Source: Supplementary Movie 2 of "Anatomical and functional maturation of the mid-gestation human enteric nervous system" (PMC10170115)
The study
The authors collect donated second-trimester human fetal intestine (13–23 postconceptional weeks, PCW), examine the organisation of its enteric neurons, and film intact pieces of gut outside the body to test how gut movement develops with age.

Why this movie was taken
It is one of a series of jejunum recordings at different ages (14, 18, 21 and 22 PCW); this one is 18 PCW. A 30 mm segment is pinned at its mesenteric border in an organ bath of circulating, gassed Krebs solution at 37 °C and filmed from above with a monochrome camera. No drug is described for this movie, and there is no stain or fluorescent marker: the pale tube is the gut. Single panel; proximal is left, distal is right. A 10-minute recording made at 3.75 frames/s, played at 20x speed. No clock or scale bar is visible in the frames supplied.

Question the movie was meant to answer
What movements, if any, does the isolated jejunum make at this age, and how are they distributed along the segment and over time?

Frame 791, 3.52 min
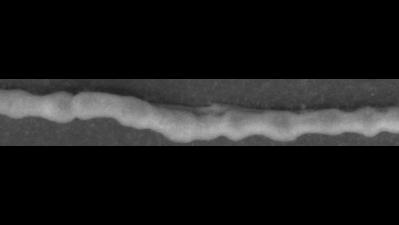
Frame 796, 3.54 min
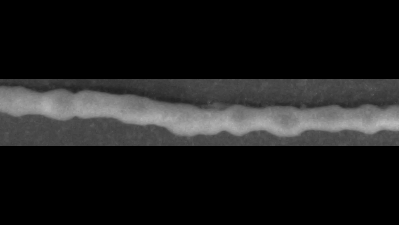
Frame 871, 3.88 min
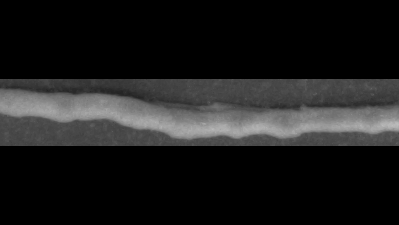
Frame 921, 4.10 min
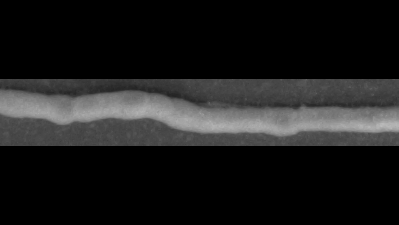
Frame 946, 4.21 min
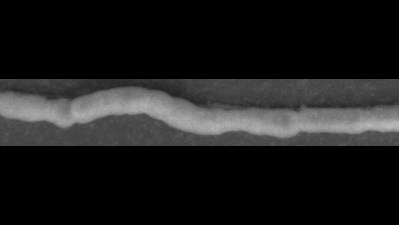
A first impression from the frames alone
The arching zone steps slowly distally over about 4 min beneath the 10 s beat. Seen: the arch crest lies near 27% of the visible length at 2.57-3.43 min, near 33% at 4.10, about 38% at 4.57, about 40-43% at 5.1-5.7, and near 54% at 6.66-6.68 after the 6.33 min rest. The sag on its oral side also shifts distally overall, from about 16% to 32%, though not in every frame. The bulge near 71% keeps its place from 3.1 to 5.7 min, so the whole gut is not simply sliding. The notes describe small crest shifts within and between beats but not this cumulative, stepwise advance. Inference: a slowly migrating envelope of recruitment over fixed-rate beating could be an immature relative of the migrating clusters of older gut. Neural or excitability drift could move it, but so could progressive loosening of the mesentery.

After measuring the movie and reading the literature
Fetal gut's bend shifts downstream in uneven jumps
In one isolated 18-week human fetal jejunum, the sideways arch of the pulsing tube sat farther downstream in later bouts of movement, but one recording cannot tell whether muscle activity was travelling or the pinned tube was simply bowing in new places.

The isolated 18-week jejunum bows sideways as it beats, and the claim was that its arch steps slowly distally, like an immature migrating cluster. The cause cannot be decided here: no drug, re-pinning, second gut or usable map of local shortening is available for this segment.

A distal shift is present. Across four bouts in one gut, the arch centroid averages 26.5, 38.7, 50.6 and 53.8% of the visible length. All three differences are distal, two clearly. That order would arise by chance once in 24, so the evidence is modest. Five of eight wall spots stayed nearly in place, which excludes whole-gut sliding but not local sliding.

The shift is uneven. The arch stands at 25-27% through the first bout, jumps to 36% between adjacent beats, and in the third bout widens around an oral shoulder fixed at 36-40%. Five of 22 beat-to-beat steps go orally, the oral sag does not progress steadily, and the crest is back near 30% by 8.3 min. With a wider measuring region the shift in bending activity is weak (rho about 0.35).

Abrupt straightening recurs, and 4 of 5 such events adjoin a late beat. The jumps are not locked to them: the first comes some 40 s after a release, and the release at 6.67 min brings no advance.

I asked whether rhythmic narrowing moves with the bend. It showed no distal trend, but the same measure detected a visible moving zone in the 21-week movie only weakly and missed modest synthetic packets. It excludes only a strong travelling packet.

My best guess, about 50%, is bowing of a pinned tube whose slack settles differently in successive bouts. Arc length builds by about 3% and collapses within seconds. The expected inverse relation with calibre held in 5 of 7 periods but only 2 of 4 within the claimed window, so buckling by circular narrowing is not established. Moving recruitment remains at about 22%, helped by smaller distal drifts early and late in this movie.

The paper already reports bouts and quiescence, plots matching whole-length breaks and pictures the arch. An untreated 18-week duodenum still also shows an arch. The nearest other work is embryonic mouse clustered ripples, with bouts but no directional bias. What remains new is a bend that moved distally over four bouts in one specimen. None of four other movies repeats it, though they bend far less.

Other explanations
(a) Distally moving recruitment, probably of longitudinal muscle, neural or excitability-driven (about 22%). For: distal order of the four bouts; smaller curvature features also drift distally at 0-1 min (about 25 to 33%) and 8.2-9.9 min (about 30 to 42%), with calibre activity following in the late one (35 to 38%, rho 0.62); older 21-22 PCW jejunum shows slow distal zones. Against: static bout 1, fixed shoulder in bout 3, oral steps, no advance in bout 4; no strong calibre packet.
(b) Progressive loosening of pins or residual mesentery (about 18%). For: bending stroke rises from about 5 px (2-3 min) to 28 px (5-6 min). Against: it falls to 6 px by 8-9 min and the crest returns to about 30%, so not simple one-way loosening.
(c) Luminal fluid shifting (about 7%): widest zone is at 44-50% for most of 3.75-7.25 min, not tracking the arch.
(d) Whole-gut or camera slide (about 3%): 5 of 8 wall spots stay put.
The on/off bouts are a separate matter. Neural clustering is plausible from the paper's duodenum TTX data, untested in this segment.

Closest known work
Nearest: PMC10418201 (opened): embryonic mouse small intestine 'clustered ripples', on/off bouts with jerking movement, smooth contour in quiescence, dependent on neural signalling, reported by its authors as also seen in human fetal gut. Same: bouts and pauses. Different: no directional bias, diameter maps only, no bend. Left as new: only the distal shift of a bend over four bouts in one gut, cause unknown.
PMC10170115 (opened; source): reports the bouts, not the shift.
PMC7817771 (opened): mouse intestine clusters with a minute rhythm, abolished by TTX and NO-synthase block; bout timing similar, no bend described in the passages read.
PMC11363105 (opened): E18.5 mouse gut, TTX-sensitive alternation of contraction frequency plus pendular longitudinal contractions; no migrating arch in the passages read.
PMC11458798 (opened): circular contractions create longitudinal tension in embryonic gut; background only.
PMC5319669, PMC8206791: seen in search, not opened.

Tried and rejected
Calibre-power centroid as proof that circular activity stays put: withdrawn after its positive control was weak. Claim that jumps fall at releases: withdrawn, because the first jump follows about 40 s after a release. Crest alone as position: unreliable in bout 3. Convex-hull anal foot: often ran to the picture end. Matching between rest frames: mostly r 0.3-0.7. Pin location from fixed bright spots: inconclusive. Beat-wise p values: not used, beats within a bout are not independent. Movie 4: segmentation spoilt.

